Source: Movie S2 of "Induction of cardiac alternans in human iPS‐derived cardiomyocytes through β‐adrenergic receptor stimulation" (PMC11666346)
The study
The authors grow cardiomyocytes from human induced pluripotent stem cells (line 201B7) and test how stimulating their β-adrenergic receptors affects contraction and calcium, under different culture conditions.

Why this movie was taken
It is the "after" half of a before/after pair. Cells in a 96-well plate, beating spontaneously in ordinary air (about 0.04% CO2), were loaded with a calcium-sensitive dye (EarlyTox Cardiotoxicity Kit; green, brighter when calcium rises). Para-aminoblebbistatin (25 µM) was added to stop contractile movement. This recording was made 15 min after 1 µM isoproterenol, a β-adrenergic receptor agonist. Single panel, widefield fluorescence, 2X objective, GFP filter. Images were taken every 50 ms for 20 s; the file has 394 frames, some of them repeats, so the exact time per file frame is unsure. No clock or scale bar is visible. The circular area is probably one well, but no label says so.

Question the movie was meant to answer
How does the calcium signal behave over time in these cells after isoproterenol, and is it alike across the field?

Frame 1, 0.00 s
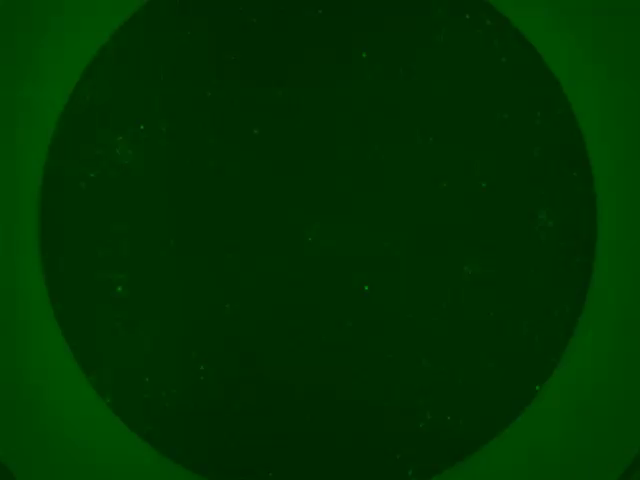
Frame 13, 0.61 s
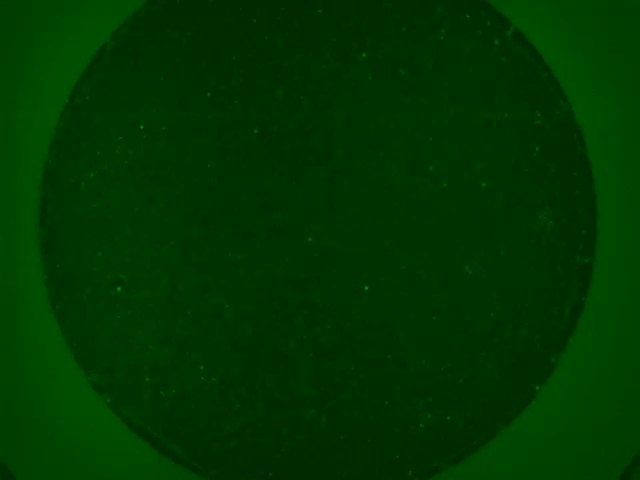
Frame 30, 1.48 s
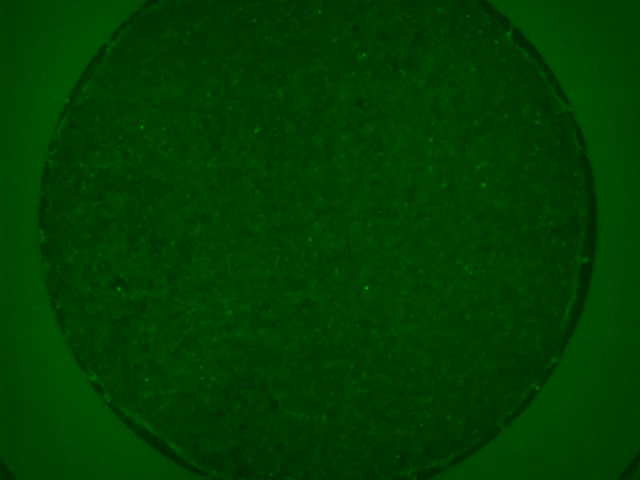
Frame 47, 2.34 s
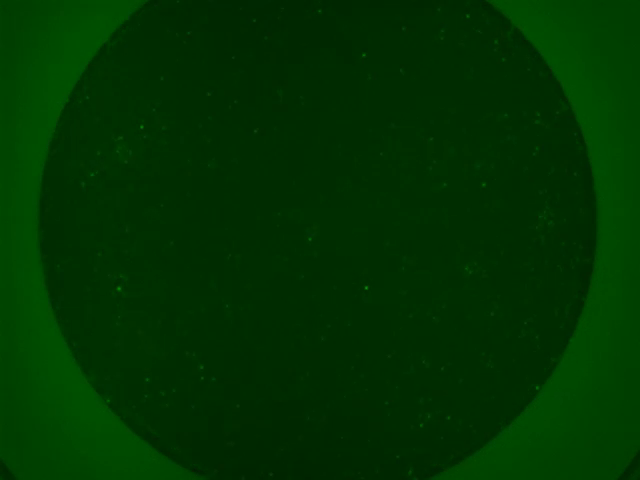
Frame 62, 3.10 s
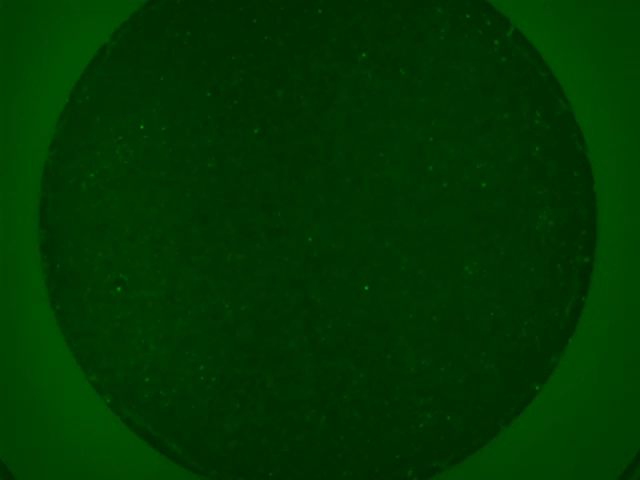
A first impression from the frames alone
The region that activates first recovers last, so calcium recovery runs against activation. Frames: this side is ahead in the upstrokes at 2.75, 3.97, 9.01 and 12.77 s, yet still glows at 3.10, 13.13 and 14.45 s when the rest is largely dark. It also peaks somewhat dimmer. The notes found longer transients in the same region before the drug (about 0.87-0.91 s against 0.55-0.66 s), so isoproterenol did not create the difference. Established: early-activated heart muscle often has longer action potentials. Inference: a patch with longer action potentials, slower SERCA uptake or a different cell mix (for example more immature or pacemaker-like cells) could both start the beat and clear calcium late. The patch is localised rather than graded across the sheet, which favours a local cell difference over a general activation-recovery gradient.

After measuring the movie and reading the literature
Where heart-cell beats start, calcium clears last
In one dish of lab-grown human heart cells, a patch on the left holds its calcium about 40-50% longer than the rest in every beat measured; after an adrenaline-like drug the beats also start in or beside this patch, whereas before the drug most of them started lower down on the same side.

What is missing comes first: this is one well, never paced from another side, with no voltage recording and no staining. The cause is therefore untested.

What is seen is clear. After isoproterenol each calcium wave crosses the well from the left in about 30 ms. A patch on that side leads the rest in 16 of 16 beats and half-recovers 88-144 ms late in 16 of 16. Across the well, earlier firing goes with longer calcium (rho -0.83; odd and even beats agree). The patch is not an island: duration keeps falling across the sheet, with rho -0.69 even outside the slowest quarter. The reader's 'localised rather than graded' is thus wrong.

Before the drug the same patch was already slow, late in 5 of 5 measurable beats. But it was not the place of first activation: most of the earliest blocks lay outside it in 6 of 6 beats, against 1 of 16 afterwards. Five of six beats began lower on the left side. So the title holds after the drug and only loosely before it.

That change gives a natural test. If firing first made cells slow, durations should follow the origin. They hardly did: duration maps before and after correlate 0.97, activation maps 0.68, and blocks whose activation moved earlier or later shortened almost alike, to 0.489 and 0.476 of their former duration. Activation order has a small effect, about -0.6 ms per ms, within published electrotonic slopes of -1.03 to -0.26, whereas the whole map has about -4. Dye load is also unlikely as main cause: patch blocks matched for baseline and amplitude are slower in 53 of 53 pairs after and 29 of 29 before, although 16 and 40 of 69 blocks had no match.

I conclude that slowness belongs to the place (about 0.8). Longer action potentials, slower uptake, other cells or local culture conditions could each explain it. Against a clean separation, both origins lie in slow cells, the lower one at the 85th percentile.

The paper's Figure 3c plots five regions, the left ones visibly wider, but discusses only alternating amplitude. Regional action-potential differences of millimetre size are known in human stem-cell cardiomyocytes, fixed slow sites at Purkinje junctions, and initiation sites altered by isoproterenol in rat monolayers. Left as new is their meeting in one well: the beat origin moving into a fixed slow territory under isoproterenol.

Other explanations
Electrotonic lengthening where the beat starts: present but small. Between-drug slope about -0.6, inside the published range of -1.03 (rat) to -0.26 (pig), against about -4 for the whole map. Main cause: 0.07.
Dye load, buffering or focus: patch baseline is a little higher and amplitude lower. Against: matched pairs 53 of 53 and 29 of 29 still slower; partial activation-CTD50 correlation with baseline and amplitude removed -0.84 and -0.77; local baseline or amplitude barely predicts local duration (0.04, -0.12 to -0.09). But 16 of 69 (after) and 40 of 69 (before) patch blocks found no match, and dye saturation with raised calcium cannot be seen in a one-wavelength dye. Main cause: 0.08.
Local temperature, gas or seeding at the left side of the well: would also be fixed in place; not separable from a cell difference by these movies. Counted inside the 'belongs to the place' reading.
Drug effect: rejected, present before the drug.
Repeated frames, compression, clipping, rim shading: do not produce the map.

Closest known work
Nearest: PMC4700458 (opened, passages). Voltage mapping of human ES-cardiomyocyte clusters: distinct mm-scale regions of long and short action potentials at a common paced rate. Same: stable regional difference within one preparation. Differs: voltage, clusters, paced; the passages read do not link it to where spontaneous beats start.
PMC6010581 (opened, passages): sheep Purkinje-muscle junctions keep the longest action potential whatever the pacing site. Same logic, other tissue.
PMC3792354 (opened, passages): early sites have longer action potentials by electrotonic coupling, slopes -1.03 and -0.26.
PMC4452796 (opened, passages): rat monolayers change initiation sites; isoproterenol tended to reduce their number (4 to 2 in one example). No recovery maps in passages read.
PMC5339708 (opened, passages): human ES-cardiomyocyte sheets with an edge pacemaker that moves over days.
PMC6130777 (opened, passages): damaged zones with action potentials of seconds launch waves at their border in rat monolayers.
Left as new: the fixed slow-calcium territory in a human iPS sheet and the entry of the beat origin into it after isoproterenol, in one well.

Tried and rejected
Rim shading; clipping; repeated frames; 20% instead of 50% activation (rho still -0.78); first-lit frame instead of interpolation (same origins); baseline and amplitude matching; change test for activation order; alternans linked to slow duration (well-wide rho 0.03, although the patch alternates less, 0.96 vs 0.91); S3/S4 as repeats (too small); S5 (no calcium). A check was a script error, rerun as a check. Dropped from my first version: 'the region that activates first' as a statement about both movies, and 'beat starts at the lower end of the patch', since before the drug the majority of earliest blocks lay outside the core.

